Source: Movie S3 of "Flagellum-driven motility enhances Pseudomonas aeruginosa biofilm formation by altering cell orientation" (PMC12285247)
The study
The authors pass suspensions of Pseudomonas aeruginosa PA14, motile or non-motile, through microfluidic channels at controlled flow. They film single cells with a high-speed camera to measure their paths and the angle of the cell's long axis relative to the sidewall, and they measure biofilm on the sidewalls.

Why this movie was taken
It is a control. The usual channels are made of PDMS, which lets gas through and could create an oxygen gradient between channel centre and sidewalls. Here motile wild-type cells are filmed in a chip of gas-impermeable plastic (cyclic olefin copolymer; channel 200 µm wide, 100 µm deep). Cells appear green (wild-type cells are GFP-labelled elsewhere in the paper). Single panel; epifluorescence, 60× objective, camera speed given as 200 frames per second. The printed clock runs from 0 to 0.7 s; scale bar 10 µm. The flow rate for this movie, the white box and the dark strip at the bottom are not explained.

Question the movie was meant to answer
How do wild-type cells move and orient relative to the sidewall when the channel material does not let gas through?

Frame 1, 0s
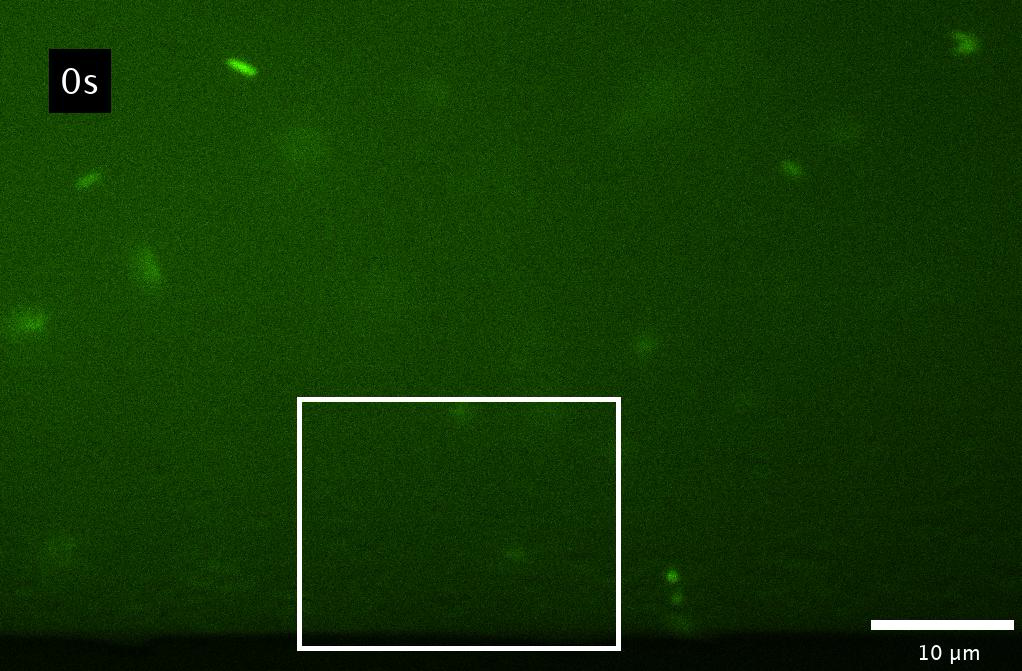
Pseudomonas aeruginosa is a rod that swims by rotating a single polar flagellum, reversing its motor to back up or turn. In a channel, flow carries each cell downstream while shear, which is steepest near the walls, rotates its body. Because a swimmer pushes along its own long axis, its angle to the sidewall helps decide whether it crosses streamlines toward the wall, where it could attach and start a biofilm. Pseudomonas also senses oxygen and can swim up a gradient of it, so oxygen leaking through PDMS might itself draw cells to the walls. The gas-impermeable plastic removes that source, leaving swimming, flow and wall contact as the main candidates, although the cells' own respiration could still deplete oxygen.

At time zero the suspension is sparse, with roughly ten cells visible at different depths, the blurred ones lying outside the focal plane. The sharpest rod, about 2 µm long, is tilted some 25–30° to the dark strip, probably the sidewall, while another leans the opposite way, so the cells share no single alignment. Most lie well away from that edge; a short row of small spots beside it could be attached cells or debris. A single frame cannot show swimming or flow direction.

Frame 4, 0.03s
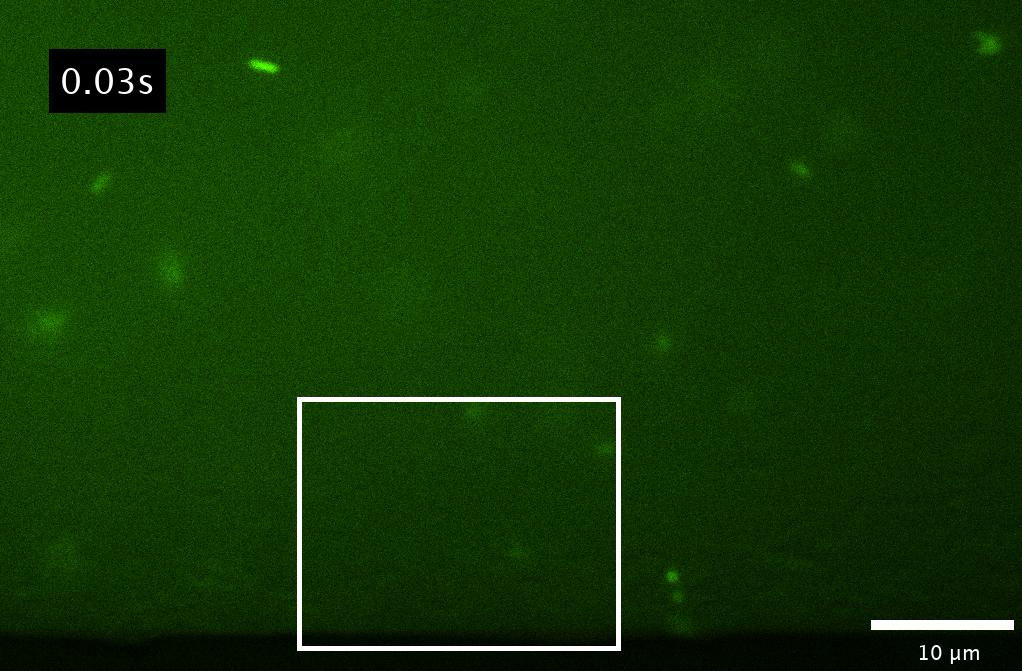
The cells are being carried downstream along the sidewall, at speeds that vary both with position and from cell to cell. In about 0.03 s the sharpest rod advances roughly 1.5 µm, near 50 µm/s, while two cells somewhat nearer the wall cover about half that distance. Cells very close to the dark edge barely move, and the row of spots beside it stays fixed, so those are stuck cells or debris. This slowing fits drag at a solid wall and supports the edge being the sidewall, though depth and swimming with or against the flow probably also contribute.

The two clearest rods also turn: one swings closer to parallel with the wall, by about 10–15°, while the other steepens by some 20°. Both turn opposite to the sense expected from simple sidewall shear, and faster than speeds this modest would likely produce. Thermal rotation of so short a body can account for much of a turn this size, and shear across the channel depth can turn a tilted rod either way; active turning is also possible. No cell visibly reaches the wall.

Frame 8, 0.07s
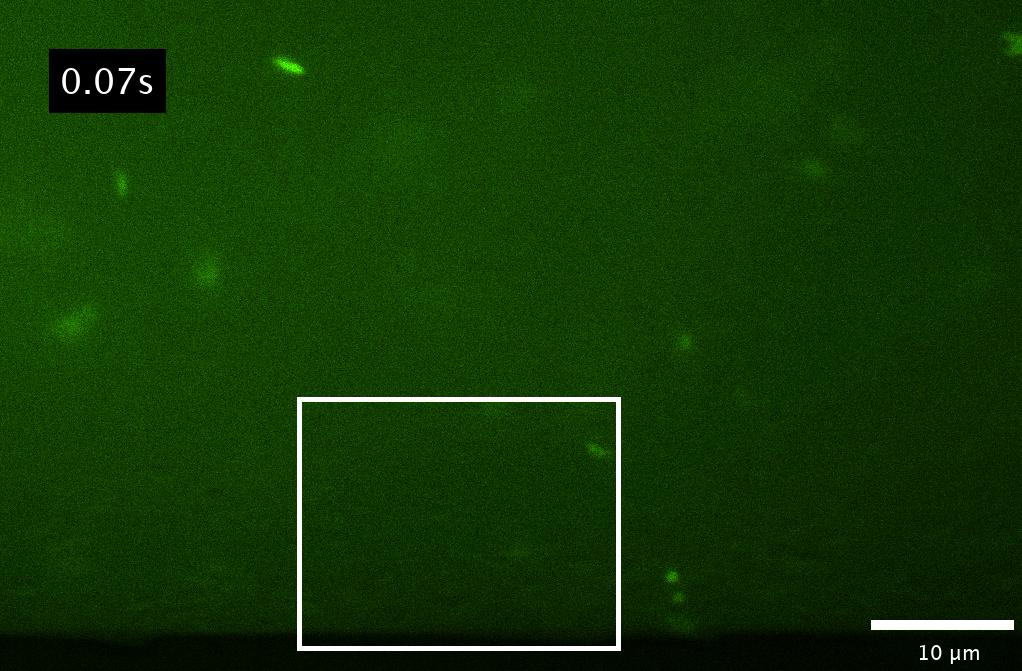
At least one cell now makes headway against the flow, the clearest sign so far of active swimming. About 13 µm from the sidewall, inside the boxed area, it moves roughly 0.5 µm upstream and then stalls, while a fainter neighbour only slightly farther out is carried about 1.5 µm downstream. A difference in depth could slow a drifting cell but not reverse it, so its flagellum is probably driving it against the current. Its body also flips its tilt across the wall-parallel direction within about 0.01 s, and it sharpens as it comes into focus.

The brightest rod swings back from about 15° to 25°. It turns only a few degrees from image to image, far less than the boxed swimmer, so this looks more like thermal rotation than flagellum-driven rocking. The second rod keeps turning against the expected shear sense, from about 45° to just past perpendicular, so an active turn or tilting in depth remains possible. Swimming therefore helps explain why cells at similar distances from the wall differ in speed. Still, no cell clearly approaches the wall, and the attached spots stay fixed.

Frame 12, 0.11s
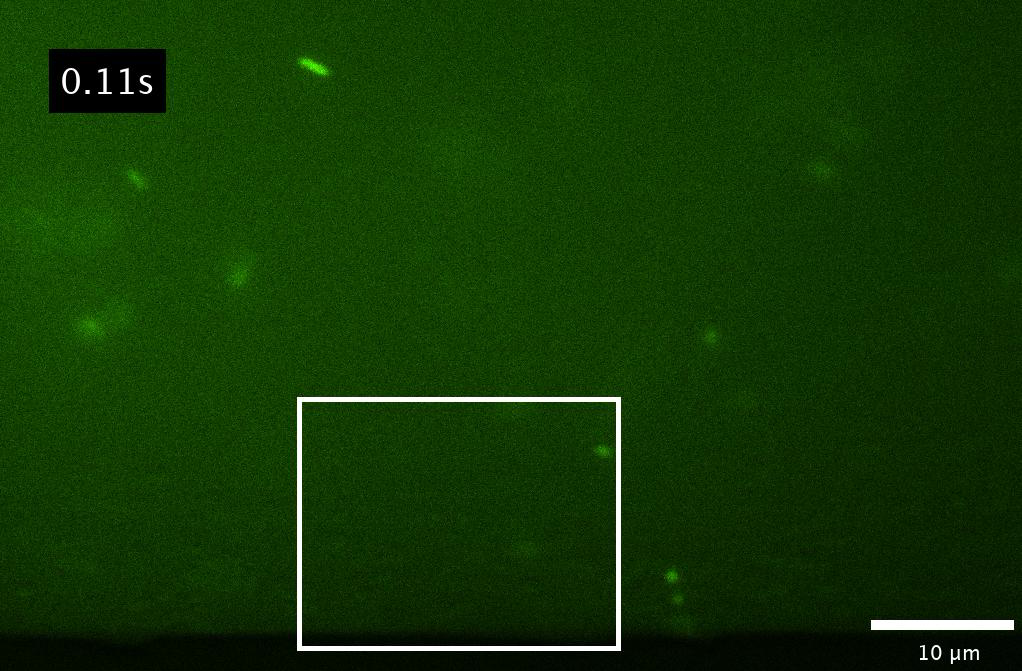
The flow regains its hold on the boxed swimmer: having stalled, it slips about 0.4 µm downstream while a faint neighbour slightly farther out covers about 1 µm. It is still being held back, probably by continued swimming against the current, although a slower layer at its depth could contribute. Its body also ends closer to parallel with the wall.

Distance from the sidewall predicts speed poorly. A blurred cell about 25 µm out travels roughly 2.3 µm, outrunning the brightest rod about 40 µm out (1.7 µm), whereas another around 33 µm out moves only 0.5 µm. Differences in depth, and probably swimming, must add to sidewall drag.

The second rod swings another 40–45°, still against the expected shear sense. This continuous rotation favours an active turn or slow body precession over rapid wobble. The brightest rod, by contrast, holds near 25°, so orientation remains individual. No cell visibly reaches the wall, and the attached spots stay put.

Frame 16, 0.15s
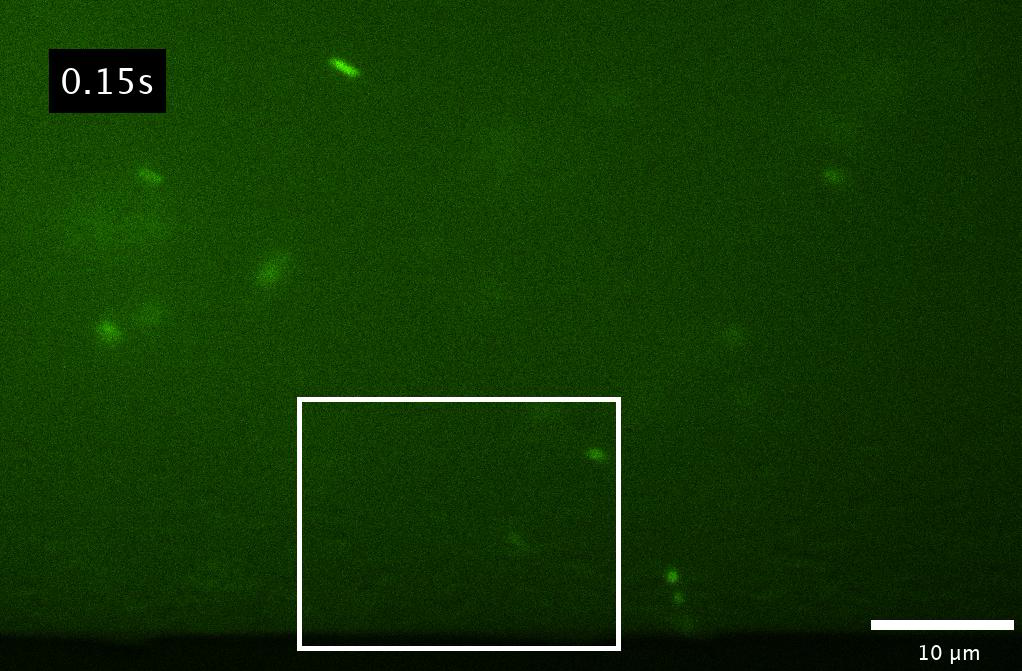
The flow's hold on the boxed swimmer proves brief: after a pause it heads upstream again, gaining about 0.6 µm between 0.12 and 0.15 s and edging roughly 0.3 µm closer to the sidewall. Its tilt flips across the wall-parallel direction and back within a few hundredths of a second, consistent with body wobble as the flagellum turns.

A fainter cell about 6–7 µm from the wall also moves upstream, by about 0.9 µm, while drawing about 0.8 µm away from it. As its outline sharpens, its long axis lies roughly along that oblique path, as expected of a swimmer propelled lengthwise. Slower flow near the wall probably lets both cells outswim the current, but they cross streamlines in opposite directions.

Farther out, the brightest rod rides about 2 µm downstream, still near 25–30°. The second rod covers only 0.9 µm and turns another 20° or so against the expected shear sense. The attached spots stay put.

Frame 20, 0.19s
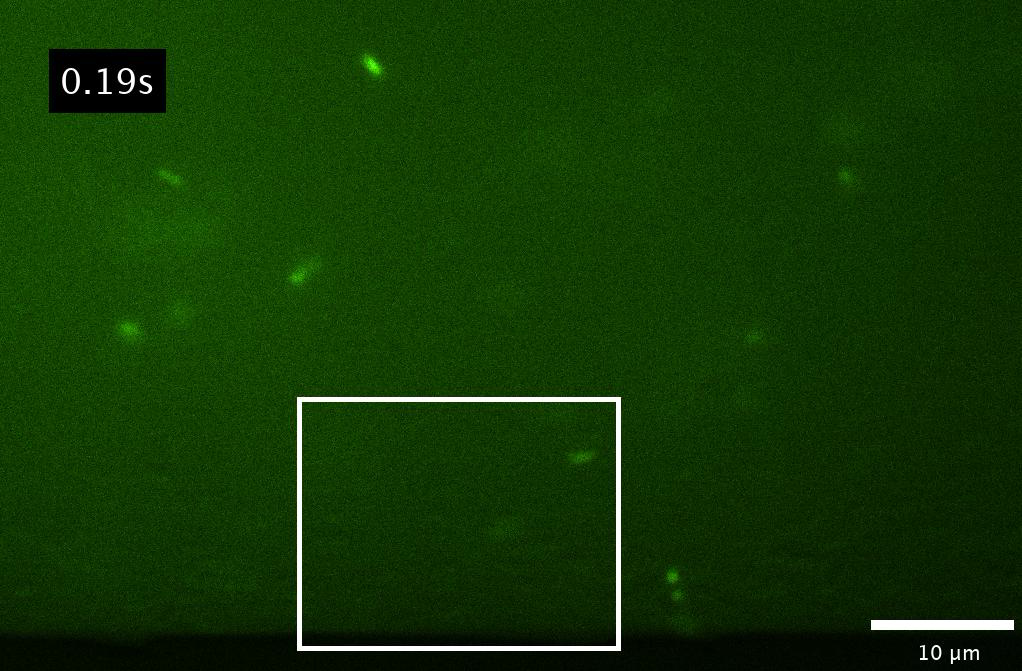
The boxed swimmer now holds its upstream course, gaining about 1.1 µm in 0.04 s, its largest net advance so far. A faint cell slightly farther from the sidewall drifts about 1.3 µm downstream, so the flagellum is probably outpacing the local current. The swimmer's tilt keeps crossing the wall-parallel direction while its path stays nearly straight, fitting body wobble around a steady heading. It barely nears the wall. The fainter upstream swimmer advances another 0.8 µm while moving about 0.7 µm away from the wall, then blurs, probably leaving focus.

Farther out, the brightest rod steepens progressively from about 30° to 50°, while the second rod stops turning near 25–30°. The brightest rod turns in the expected shear sense, but probably too fast for sidewall shear alone; its shorter outline suggests it also tilts in depth. A blurred cell about 25 µm out sharpens into an oblique rod while carried 2.4 µm downstream, so cells also move or tilt through depth. The attached spots stay fixed.

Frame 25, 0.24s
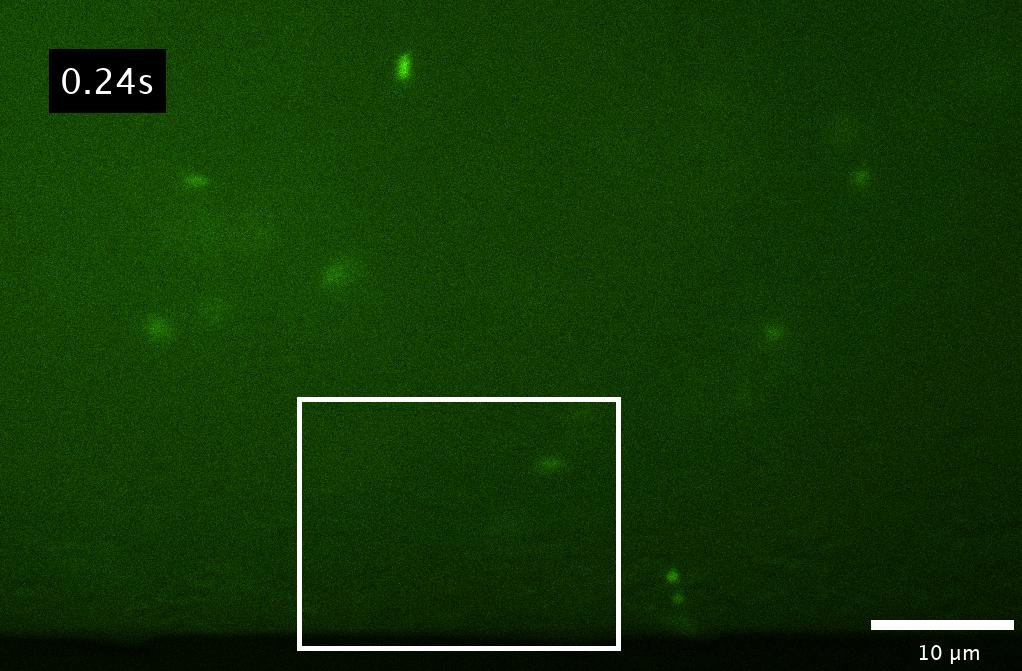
The boxed swimmer is now on a sustained upstream run, gaining about 2.2 µm in 0.05 s, roughly twice its previous advance. Its net speed against the current is near 45 µm/s, already about the 45 µm/s mean swimming speed measured for PA14 (PMC7275075), so it must be swimming still faster through any opposing fluid. The run is slightly oblique, taking it about 0.5 µm closer to the sidewall, now some 12 µm away. Its wall-facing end leads for much of the run, as expected of lengthwise propulsion. It also blurs, so it is probably moving in depth too. The fainter upstream swimmer blurs further: it gains another 0.4 µm or so upstream and 0.5 µm away from the wall, then its advance ends, so flow, depth or a change in swimming has begun to check it.

Farther out, flow still dominates. The brightest rod travels about 2.2 µm downstream while turning about 50°, from oblique to just past perpendicular. Its continued rotation in the expected shear sense makes simple back-and-forth wobble less likely, but remains too fast for sidewall shear alone. The second rod turns the other way, to nearly wall-parallel, so orientations stay individual. The attached spots stay put.

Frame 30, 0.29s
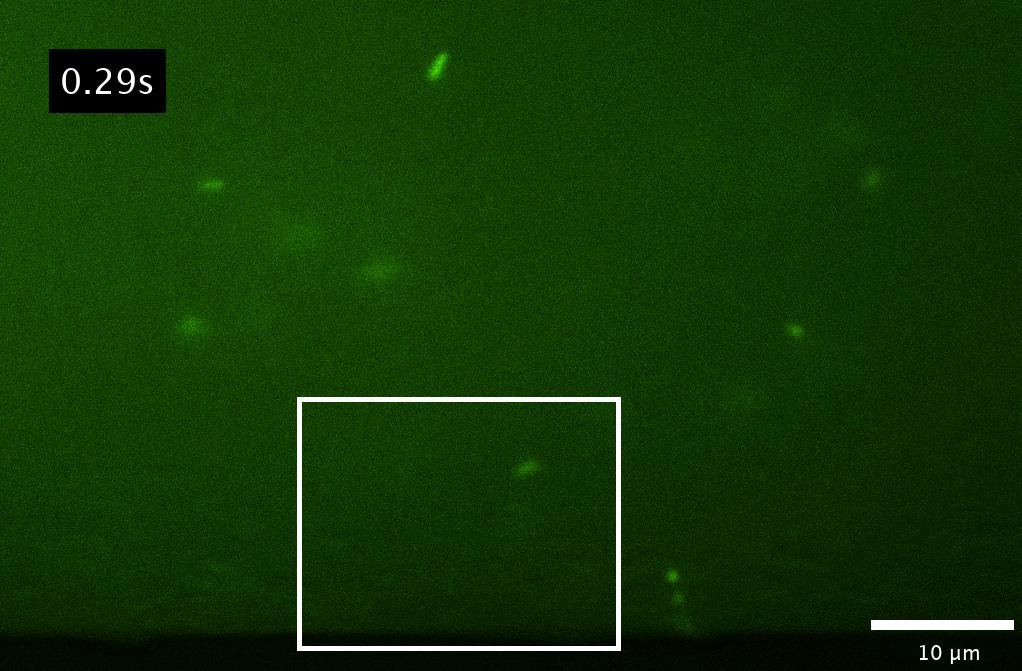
The boxed swimmer keeps driving upstream on the same oblique heading, though somewhat more slowly: it gains about 1.6 µm in 0.05 s, or roughly 33 µm/s net, and edges about 0.3 µm closer to the sidewall. Its body rocks between near wall-parallel and about 20–30° in successive images, with the leading end tipped toward the wall. That fits a body wobbling around a heading of about 10–15°, probably from flagellar thrust off the body axis; sampling every 0.01 s may be too coarse to give the true wobble rate. It also regains some sharpness, so it probably returned toward focus. The fainter swimmer nearer the wall fades and slips about 1 µm back downstream, so flow probably reclaims it.

The brightest rod drifts 2.4 µm downstream while turning another 25–30° past perpendicular. Its steady rotation in the expected shear sense is slower now, but still probably too fast for sidewall shear alone. The second rod stays within about 10° of wall-parallel, its earlier turning over. No cell visibly reaches the wall, and the attached spots stay fixed.

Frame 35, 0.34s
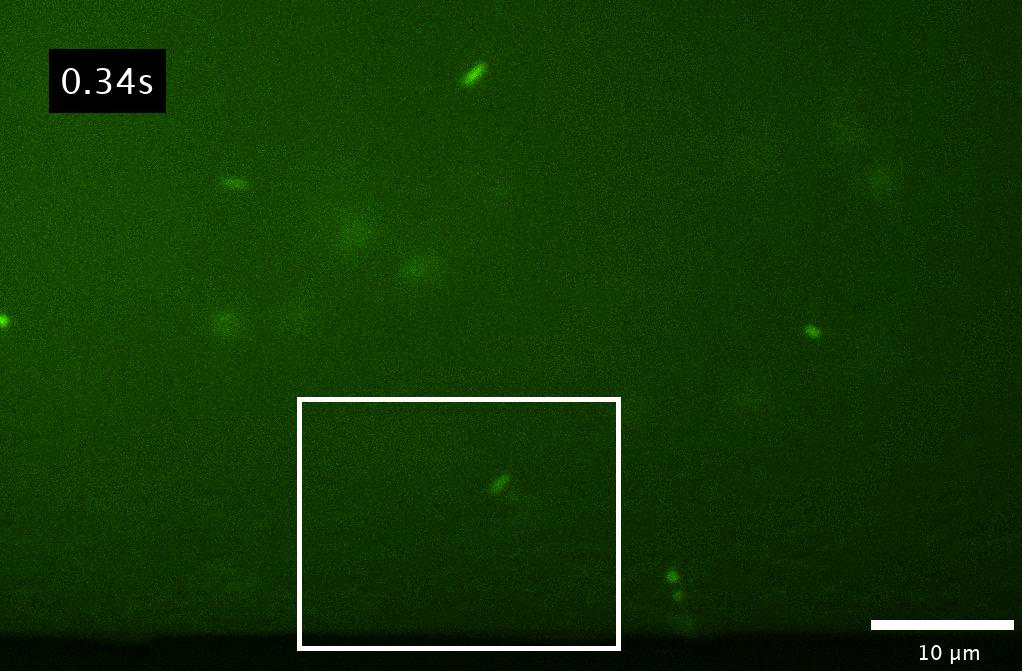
The boxed swimmer now turns toward the sidewall while still driving upstream. It gains about 1.9 µm against the flow and moves about 1 µm wallward, leaving it some 10.5 µm out. Most of that approach comes after 0.31 s, when its path steepens to roughly 40°. Its body still rocks from image to image, but now between about 20° and 50°, so the axis it wobbles around has rotated along with its path. This coupling of path and body axis fits propulsion along the cell's length. The turn runs opposite to the sense expected from sidewall shear, so flagellar steering is a better guess; shear across the channel depth could also contribute. Active wallward swimming is visible here without gas-permeable PDMS, though one cell cannot exclude oxygen sensing.

The brightest rod rides about 2.6 µm downstream, its rotation in the shear sense slowing to about 20°. The second rod stays near wall-parallel. The attached spots stay fixed.

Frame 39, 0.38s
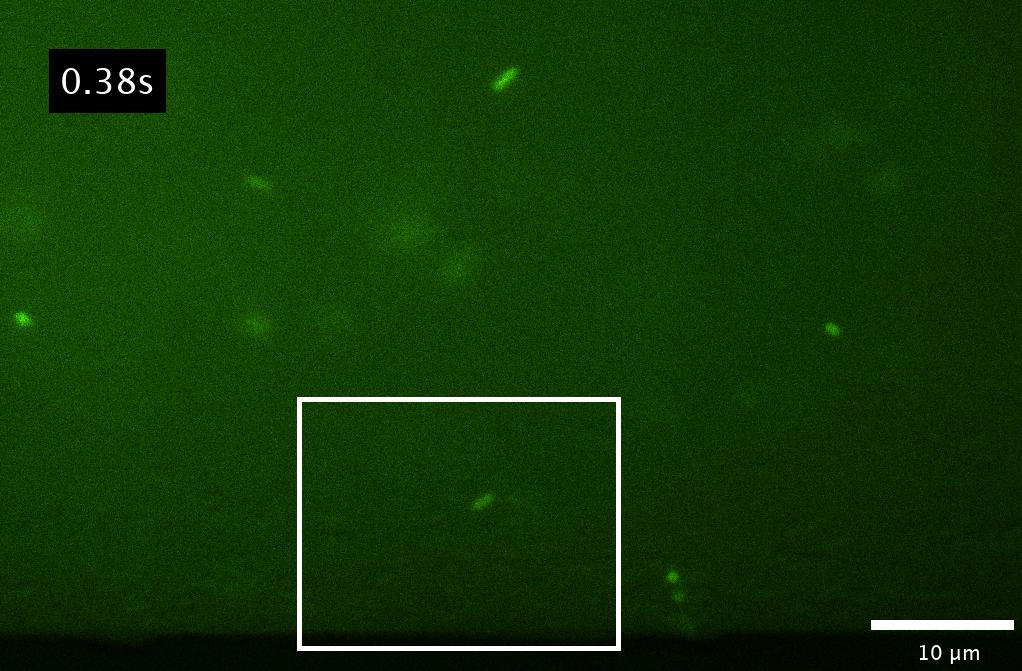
The boxed swimmer continues toward the sidewall, gaining about 1.3 µm wallward in 0.04 s and ending about 9 µm out. It still makes headway against the flow, about 1.2 µm, so its path slopes about 45°. Its body rocks between roughly 10° and 45°, averaging shallower than that path. Opposing flow may explain the mismatch: it cancels part of the cell's upstream thrust but none of its wallward thrust, so the net path can be steeper than the heading. Its turn therefore lasted long enough to carry it across streamlines, though it has not reached the wall.

Farther out, most drifting cells hold their distance from the wall. The brightest rod is a mild exception: it travels about 2.2 µm downstream, nearly stops turning, near 40–45°, and has slid some 0.9 µm wallward since 0.29 s, more than its usual jitter, so slow swimming is possible. A blurred cell about 28 µm out moves about 3.6 µm, while another blurred cell farther out manages only about 0.5 µm, so depth and probably swimming still set individual speeds. The attached spots stay fixed.

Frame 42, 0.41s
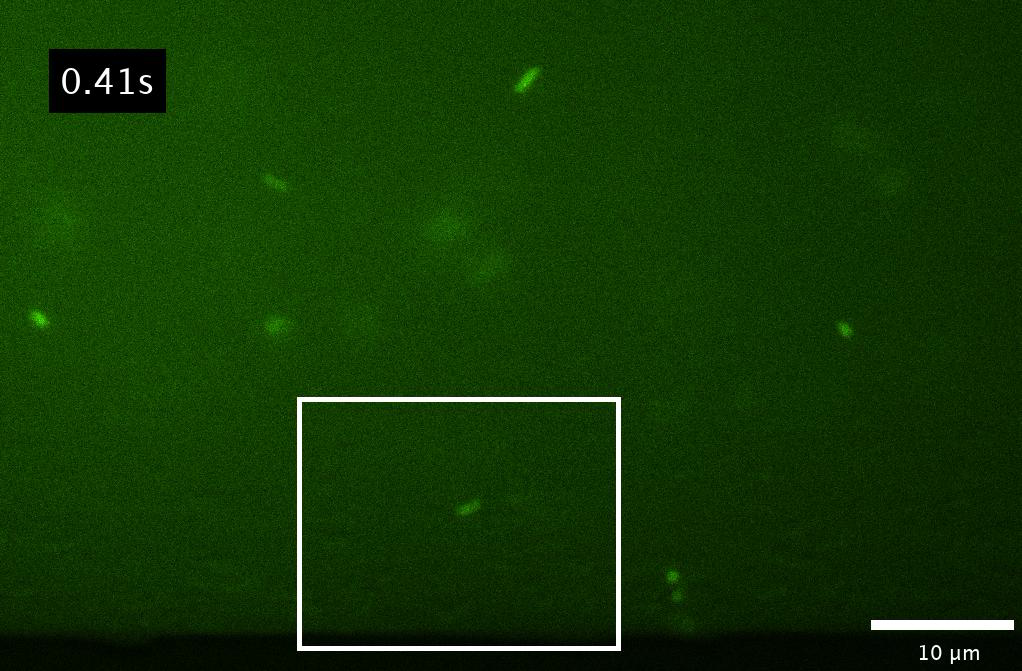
The boxed swimmer is still closing on the sidewall, but on a shallower course: in about 0.03 s it gains roughly 1 µm against the flow and only 0.4 µm wallward, ending about 8.8 µm out. Its path has flattened from about 45° to 20–25°, so more of its net motion is now upstream. Its body keeps rocking between about 10° and 35°, roughly centred on that path. This weakens my suggestion that opposing flow steepens the path relative to the body; four samples of a wobbling cell cannot settle it. A slight flagellar steering change or a tilt in depth could explain the flattening.

Farther out, flow dominates. Three drifting rods, about 21–32 µm from the wall and including the second rod, each steepen by some 10–20° in the expected shear sense. Thermal rotation and shear across the channel depth can probably produce turns of this size, so they need not mean swimming. The brightest rod holds near 45° while moving 1.6 µm downstream. The attached spots stay fixed.

